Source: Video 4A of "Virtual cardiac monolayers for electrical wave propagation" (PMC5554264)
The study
The authors culture ventricular cells from newborn rats (cardiomyocytes mixed with fibroblasts) as monolayers, on uniform substrates (isotropic) or on aligned polymer nanofibres (anisotropic). They measure cell shapes, build a computer model of tissue formation, and compare excitation in virtual and real monolayers.

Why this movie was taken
It appears to be one of the experimental optical mapping recordings that accompany the activation maps. 3- to 5-day-old confluent monolayers were loaded with the calcium-sensitive dye Fluo-4-AM (grey levels; brighter should mean higher calcium), kept in Tyrode's solution at room temperature and stimulated with an electrode. Single panel, low-magnification macroscope; the camera ran at 68 frames per second, but the playback interval of this file is not stated. No clock or scale is given. Processing of this file is not stated. Unsure: whether this sample is isotropic or on nanofibres (first in the set, so possibly isotropic), and where the electrode sits.

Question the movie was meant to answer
How does excitation travel across the monolayer, in which directions and how fast, and what shape does its front have?

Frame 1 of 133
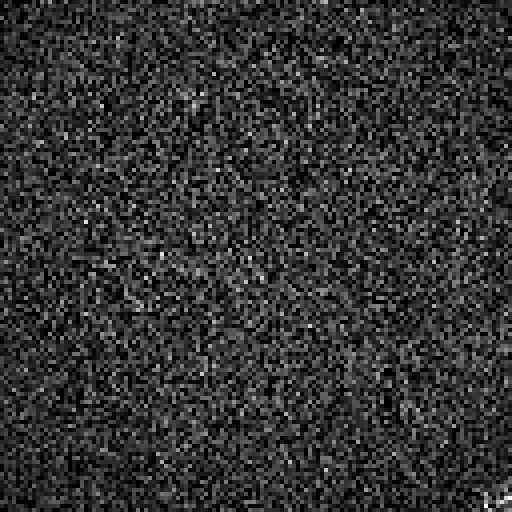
The monolayer is a confluent sheet of newborn rat ventricular cardiomyocytes with fibroblasts interspersed, and it appears to be between beats. Fluo-4 shows only pixel-scale speckle, with no coherent patch or front of raised calcium. Cytosolic calcium is therefore probably low across the sheet, though a weak or late-decaying transient could hide in this noise.

In such cultures, a stimulus depolarises cells near the electrode and opens their sodium channels. Current passes through gap junctions and brings neighbouring myocytes to threshold, so the action potential spreads from cell to cell. In each myocyte, L-type calcium channels then open and trigger release from the sarcoplasmic reticulum. Fluo-4 reports this calcium rise, which follows the voltage upstroke by a few milliseconds and outlasts it, so its leading edge can stand in for the electrical front. SERCA and the sodium-calcium exchanger later return calcium to rest. Fibroblasts do not fire, so they may slow the front or make it ragged.

The experiment asks how cell shape and coupling set that front: roughly round if conduction is equal in all directions, elongated if cells are aligned. Individual cells are not resolved here, so this frame cannot reveal their alignment.

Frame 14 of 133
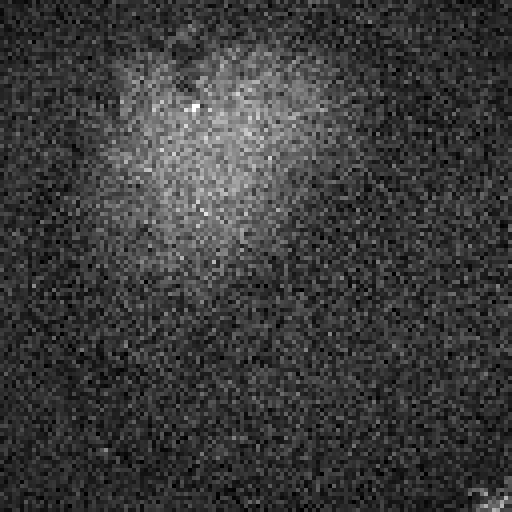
The stimulated wave has started: a small group of myocytes fires, then recruits its neighbours outward in all available directions. Fluo-4 stays at baseline through about frame 7. By frame 10 calcium is raised in a compact patch, which roughly doubles in width by frame 14 while its centre keeps brightening; none of these cells has visibly recovered. The soft margin and the gradual brightening cannot be read as slow calcium release alone, because the file carries each image over into the next few frames, which roughly doubles the apparent rise time near the electrode.

The patch forms at a tiny bright spot where a dim notch ends. The spot was faintly present before the wave, so it probably marks the electrode tip, but it also brightens in step with the cells around it, so it probably carries Fluo-4 light as well, from cells at the tip or scattered by it. The notch is probably the electrode's shadow, though unexcitable cells remain possible.

The active region is nearly as wide as it is long, which favours near-isotropic conduction over strong fibre alignment. It reaches farther on the side away from the notch. The front on the notch side has already nearly stopped, probably because the sheet's edge lies close by.

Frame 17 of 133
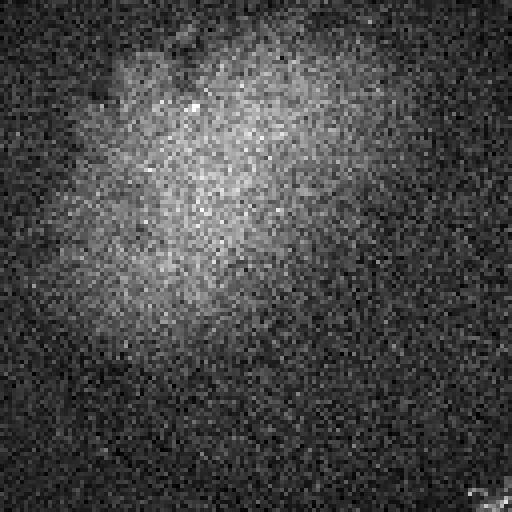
The wave keeps recruiting resting myocytes, and about a quarter of the sheet has now been excited. The excited region is roughly one and a half times as long as it is wide, but this elongation probably reflects where the electrode sits rather than aligned cells. On the electrode's outer side the front has stopped at what is probably the nearby edge of the sheet, and the long axis runs parallel to that edge. A circular front of this radius cut off there would look just as elongated.

Towards resting tissue the front still advances in every direction. It is somewhat slower on the flank facing the large resting area than on either side of it, so weak anisotropy or a patch of weaker coupling is possible; cell orientation is not visible here. Fluo-4 also rises less on that flank, which makes the front there look further behind than it is.

Myocytes in the core have brightened further, and none has clearly recovered. The notch stays dim, and a second dim spot near it stands out as its neighbours activate; both probably mark poorly responding cells, gaps or shadowing.

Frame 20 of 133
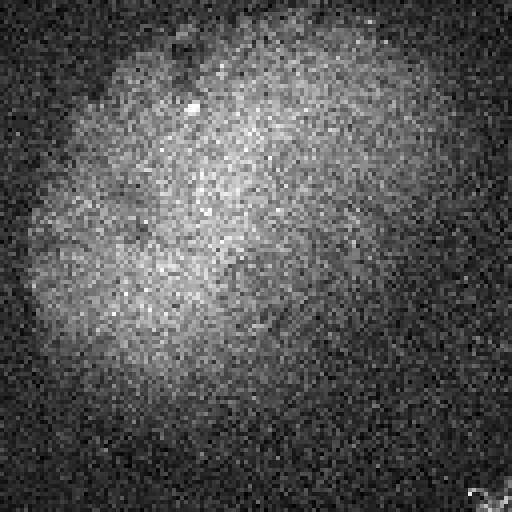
The wave is still recruiting resting myocytes, and nearly half of the sheet is now excited. The flank facing the large resting area keeps advancing: Fluo-4 rises there, though more weakly, about as fast as at the two ends. On the opposite side the margin is now sharp and arc-shaped and has hardly moved since the cells just inside it activated. The front there has probably reached the edge of the sheet, or a strip without excitable cells, and died for lack of neighbours to excite.

This supports the reading that the edge, rather than alignment, elongates the active region. Measured from the probable electrode tip, the reach into resting tissue differs by only about a quarter between directions. Weak anisotropy remains possible.

The step in brightness across the flank could mark fewer or poorly coupled myocytes, or uneven dye. Recently activated cells are brightening most, and the core shows no clear recovery.

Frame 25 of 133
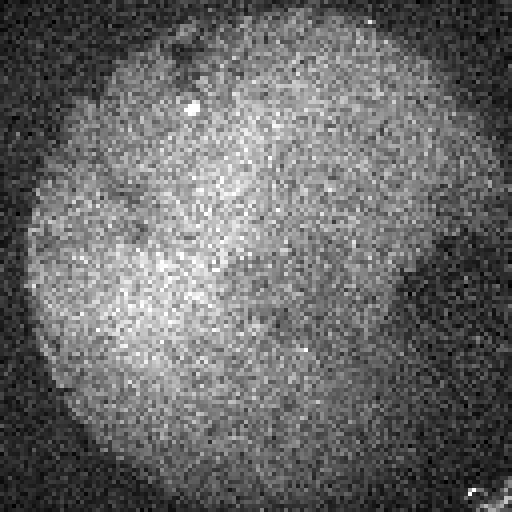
The wave has recruited most of the myocytes in view, and the Fluo-4 outline now follows a smooth arc around much of the field. This strengthens the frame 20 reading that excitation stops at the rim of a round sheet, so the rim, not cell alignment, sets much of the active region's shape.

Away from the electrode, the front crosses roughly a quarter of the sheet's width, with a soft leading margin. On the flank, however, it halts at a sharp, angular border while cells on both sides keep activating. Conduction probably fails there, through poor coupling or too few myocytes, or the sector beyond lacks responsive cells. If it lights up later from around its ends, that would favour block with a detour; lasting darkness would favour missing or unresponsive cells.

Calcium has risen most in the recently activated cells farther from the electrode, while the earliest cells change little, perhaps near their peak. No clear recovery is visible.

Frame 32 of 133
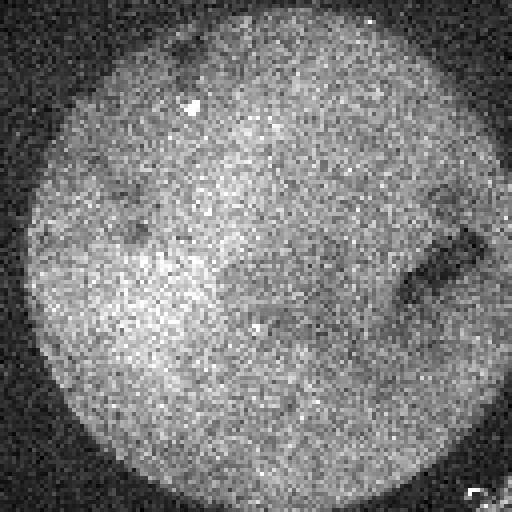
The wave has passed around both ends of the blocked border and recruited the sector behind it, so nearly the whole round sheet is now excited. One arm turns the border's inner end and sweeps across the sector toward the rim. A second arm slips past the outer end by about frames 28-29 and runs back along the rim. The two meet near the rim by about frames 31-32, where each probably dies against tissue the other has just excited. The sector therefore did contain responsive cells; it was simply reached late, through a detour.

Only a narrow strip along the border stays dark. It is either not excitable, as in a gap, scar-like fibroblast patch or damaged region, or its myocytes have yet to fire. The strip shaped the front locally, so the delay there says little about cell alignment.

With the rim reached almost everywhere, the front has almost no resting tissue left. Early-activated cells remain bright, so calcium transients outlast the wave's crossing; those around the electrode are just past their peak. Most are probably still refractory, which would prevent the detoured wave from re-entering.

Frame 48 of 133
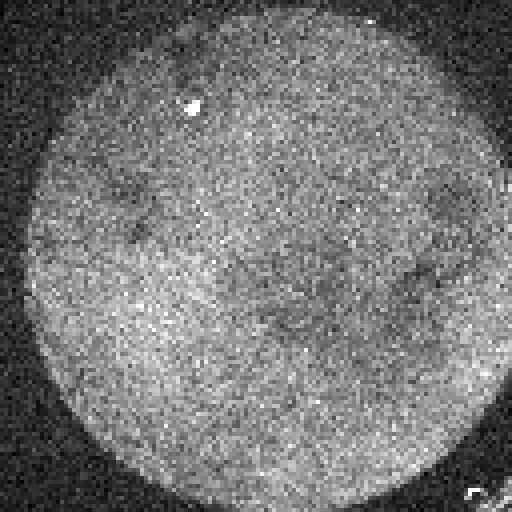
Recovery is now under way in the first-excited myocytes while the last ones are still activating. Fluo-4 around the electrode falls visibly from about frame 34 and has lost about a quarter of its rise by frame 48; the brightest early-activated tissue follows, as SERCA and the sodium-calcium exchanger probably begin to outpace release. The detoured sector near the rim instead brightens until about frame 42 and has barely begun to fade, so the decline follows the order of activation.

The dark strip also fills in, mainly from its outer part and rim-facing side at about frames 34-40, leaving a thin inner kink by frame 43 that is faint by frame 48. Most of the strip therefore does contain responsive cells, which fire very late and more weakly than their neighbours. Invasion from behind after failure from the front suggests one-way block with very slow conduction, probably from weak coupling or many fibroblasts (in similar rat cultures, more non-conducting cells bring more conduction blocks [PMC6438583]); slow calcium spread is less likely but possible. Tissue on the electrode side does not brighten again, so no re-entry is visible.

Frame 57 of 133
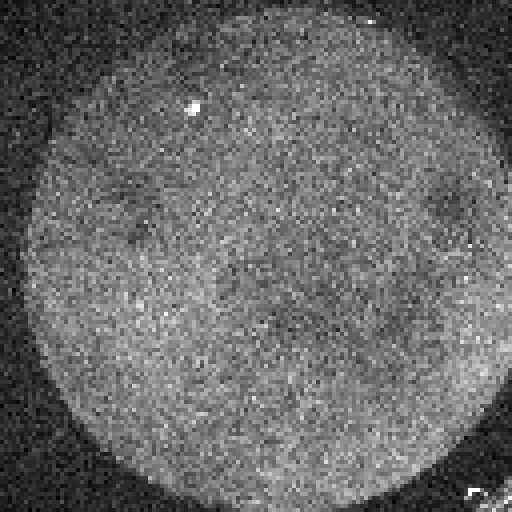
The sheet is now in its recovery phase: myocytes almost everywhere are removing calcium faster than they release it, and no new wave is visible. Fluo-4 falls gradually across the sheet while the cell-free surround changes little, so a drop in illumination is an unlikely cause. The decline is graded in the order of activation: about half of the rise is left around the electrode by frame 57, three-fifths in the middle of the sheet, and more than four-fifths in the late-activated sector near the rim.

Recovery has no sharp edge, because each cell clears calcium slowly, through SERCA and the sodium-calcium exchanger, which room temperature slows further. The decline in each place lasts much longer than the wave took to cross, so the recovering zones overlap into a shallow gradient. The order is nevertheless kept: cells that fired later are recovering later.

The remaining kink of the dark strip blends into its surroundings by about frame 54. Because the neighbours are dimming, this does not prove that its last cells fired. The persistent dim spots probably reflect sparse myocytes or low dye. Calcium has not clearly reached rest.

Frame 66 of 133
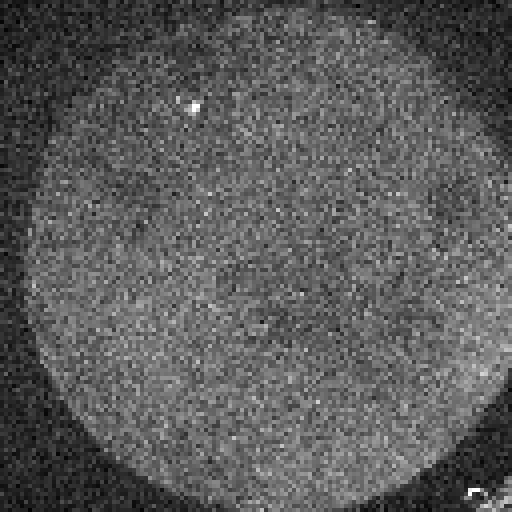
The myocytes keep lowering their calcium together, and the sheet is still partway through relaxation. Fluo-4 falls smoothly almost everywhere while the cell-free surround stays about the same. The brightest tissue on the electrode side of the former block loses the most, so regional differences flatten. A fall that is largest where calcium was highest fits removal by SERCA and the sodium-calcium exchanger, whose flux drops as calcium drops, though dye concentration also scales the signal.

The late-activated sector near the rim remains relatively bright, while tissue around the electrode is among the dimmest, so a trace of activation order survives. Because the sheet could not be told from its surround before the stimulus, its still-visible round outline probably means that calcium has not yet returned to rest.

A few bright pixels appear beside the electrode tip, but the neighbouring cells do not brighten. They probably reflect slight movement of the tip or tissue rather than a new beat. No second wave or re-entry is visible.

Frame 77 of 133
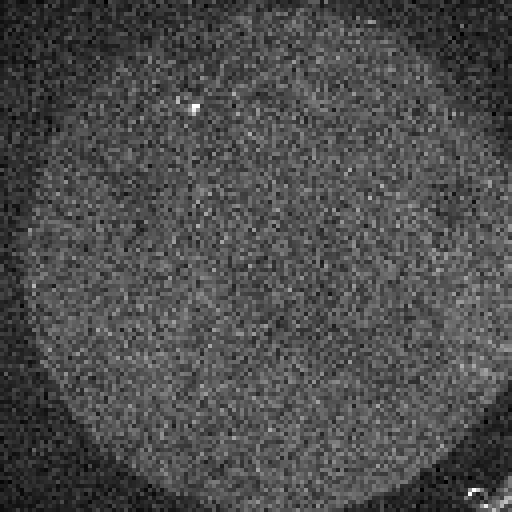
The myocytes are still clearing calcium, and the sheet is past most of its recovery but not yet at rest. Fluo-4 falls steadily in nearly all the tissue with no reversal. About a quarter of the rise is left around the electrode and in the middle of the sheet, and about two-fifths in the late-activated rim sector, which now fades clearly too and stands out only slightly. The round outline persists, so some calcium remains above resting level.

If each file frame is one camera frame, about one second has passed since the stimulus, a plausible transient for neonatal myocytes at room temperature, where SERCA and the sodium-calcium exchanger run slowly. The action potential has probably ended in most cells, so they may be excitable again before calcium has fully recovered; Fluo-4 cannot show this directly. No new wave appears, so nothing is visibly re-exciting them.

The bright spot at the electrode tip fades along with the tissue, so much of its light probably follows calcium. Only the small point beside it stays nearly steady, which could be tip or tissue movement.

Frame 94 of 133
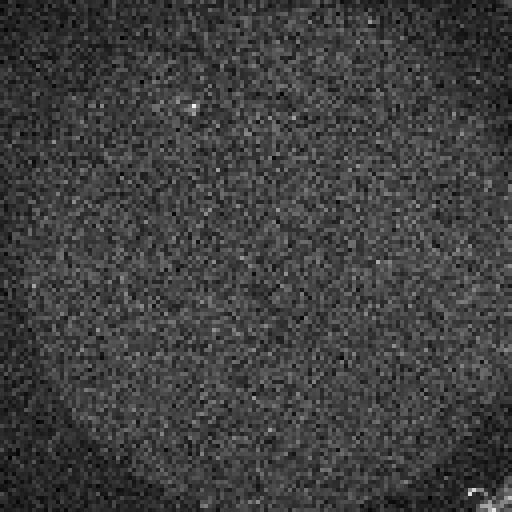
The myocytes have nearly finished clearing calcium from this beat, and the sheet is approaching rest as one unit. Fluo-4 falls steadily with no rebound, to about a tenth of its rise around the electrode. The late-activated rim sector loses most of its remaining excess, so regional differences are almost gone. Around the electrode the sheet now nearly merges with the cell-free surround, while its rim elsewhere, especially far from the electrode, remains faintly visible. A little calcium probably remains above rest there, reflecting later activation, higher dye content or both.

This slow tail fits SERCA and the sodium-calcium exchanger, whose removal rate drops as free calcium falls; SERCA is probably also refilling the sarcoplasmic reticulum for the next beat. No new wave arises, so neither re-entry nor a spontaneous focus is visible.

The bright spot at the electrode tip keeps dimming and shrinking as the tissue around it recovers, as expected if its light comes largely from Fluo-4 in or near the cells there.

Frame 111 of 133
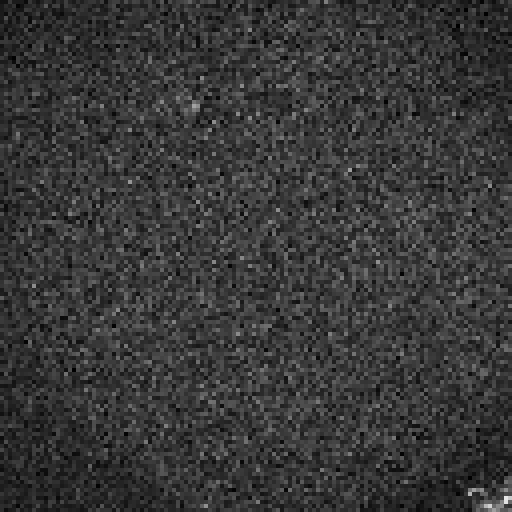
The myocytes are finishing the calcium transient, and most of the sheet is now near rest. Fluo-4 falls only slightly further, to about a twentieth of its rise, without rebound, and the late-activated rim sector no longer stands out clearly. The round outline, still traceable at frame 94, fades until only faint arcs remain far from the electrode. As the sheet's edge could not be made out before the stimulus, this merging suggests that calcium is close to its starting level, with any remainder near the noise.

If file frames match camera frames, about 1.5 seconds have passed since the stimulus, so the last removal is slow, as expected when SERCA and the exchanger work on little free calcium at room temperature. No new wave appears, so the former block has left no visible re-entry.

The bright spot beside the electrode dims towards its faint pre-stimulus appearance along with the rest of the sheet, which fits Fluo-4 light from cells at the tip; a contribution from cells relaxing back to their original position cannot be excluded.

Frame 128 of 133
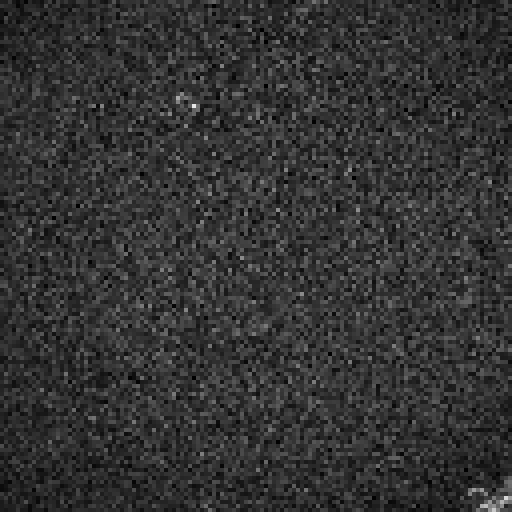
The myocytes have essentially returned to rest, and the sheet is between beats. Fluo-4 drifts down only marginally, and the last faint arcs of the rim almost merge with the cell-free surround, so any remaining raised calcium is now within the noise. If file frames match camera frames, the whole cycle has taken about 1.7 to 1.8 seconds. Most cells have probably regained excitability, yet no new front appears, so the former block has produced no visible re-entry and no spontaneous focus has fired.

The spot beside the electrode brightens slightly from about frame 119 to 122, by roughly a tenth of its rise during the beat, and remains a little raised while the neighbouring myocytes stay dark. The first beat spread well beyond the tip within a few frames, so this is unlikely to be a propagated response. A small movement of the tip, or a local calcium rise that fails to spread, could produce it.

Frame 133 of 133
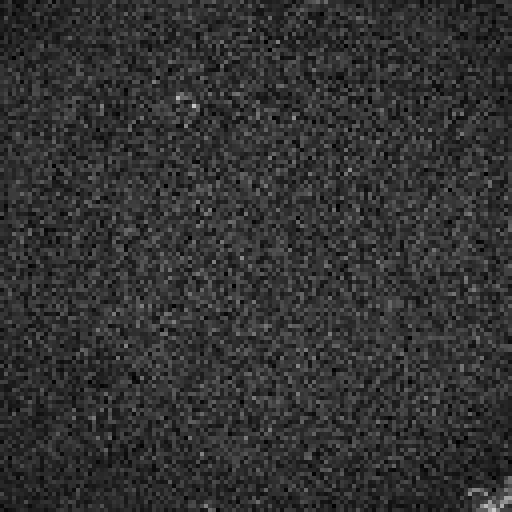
The myocytes stay at rest to the end of the recording: Fluo-4 shows no change beyond frame-to-frame noise, and neither a new front nor a local patch of raised calcium appears in the sheet. The stimulus has therefore produced a single visible beat, with no re-entry within the recording. The spot beside the electrode sinks back close to its pre-stimulus brightness while its neighbours stay dark, so its late brightening was brief and did not spread.

Over the whole cycle, activation crossed most of the sheet in about 20 frames, whereas calcium recovery took roughly 80 or more, as expected when cell-to-cell current spread is fast and calcium removal is slow. The front advanced about 4% of the sheet's diameter per frame, and its speed differed by only about a fifth to a third between directions into resting tissue. That favours near-isotropic conduction, with the rim and the poorly conducting strip shaping the front, although cell alignment itself is not visible. Absolute conduction speed remains unknown without a scale or confirmed frame interval.

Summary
The sheet works as one excitable network. A stimulated myocyte fires, its current passes through gap junctions to bring neighbours to threshold, and each action potential triggers calcium entry and release, which Fluo-4 reports. The sheet rests until about frame 7. By frame 10 calcium is raised at the probable electrode tip, and the wave then recruits resting cells outward. It stops at the near rim by frames 14–20. On the far flank it halts at an angular border by frame 25, passes around both ends of it, and has excited nearly the whole sheet by frame 32. A dark strip behind the border fills in late, from behind, by about frame 48. Recovery begins around the electrode soon after frame 30, becomes general by frame 57, and is essentially complete by frames 111–128, probably through SERCA and the sodium-calcium exchanger. No second beat or re-entry is visible through frame 133. If file frames are camera frames, activation took roughly 0.3 s and the whole cycle about 1.8 s.

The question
The movie answers partly. Excitation leaves the stimulated site in all available directions as a continuous, roughly circular front (frames 10–25). The active region looks elongated by frame 17, but its long axis parallels the nearby rim, and a circular front cut off there would look the same. Into resting tissue, speed differs by only about a fifth to a third between directions, whereas in the companion recording (Video 4B) the front runs two to three times faster along one axis. This favours near-isotropic conduction with local defects; weak anisotropy cannot be excluded, and cell alignment is not visible. The front is later bent and broken by local block, then closes by detour (frames 25–32). The front covers about 4% of the sheet's diameter per frame, or roughly three diameters per second if file frames are camera frames, but no scale is given. In related monolayer recordings pacing was 1 Hz [PMC6438583]; at that rate and 68 frames per second a second beat would be due near frame 76. None appears, so pacing was slower, a stimulus failed, or the frame interval is shorter. The soft front is not a measure of slow calcium release, because the file blends each frame with the previous few.

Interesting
1. The strip blocks the wave from the electrode side, then activates from behind (frames 25–48), after two arms of the wave have met near the rim beyond it. This could be one-way block from weak coupling or many fibroblasts, a possible substrate for re-entry at faster rates. I am sure of the delay and fairly sure of the direction, less of the cause. Pacing from the opposite side and at rising rates, then staining connexin-43 and vimentin, would test it.

2. Recovery looks diffuse but keeps the order of activation: cells reach half-recovery at about frame 60 near the electrode and about frame 73 in the last-activated tissue. Late cells have transients roughly a tenth shorter (about 43 against 48 frames at half height), so the spread of recovery is narrower than that of activation. Coupling may shorten late cells' action potentials, or the cells may differ regionally. I am sure of the order, less of the shortening. Simultaneous voltage and calcium mapping, with pacing from several sites, would separate these.

3. The calcium signal is patchy: it rises nearly twice as much in the brightest early-activated tissue as on the neighbouring flank (frames 20–36), with a sharp step between them that the wave crosses without stopping. Cells around the electrode rise about as much as most of the sheet; they later look dim (frame 57) mainly because they recover first. Myocyte density, dye loading or release per cell could explain the patches, and my confidence in any one is low. Ratiometric dye and nuclear counts would test this.

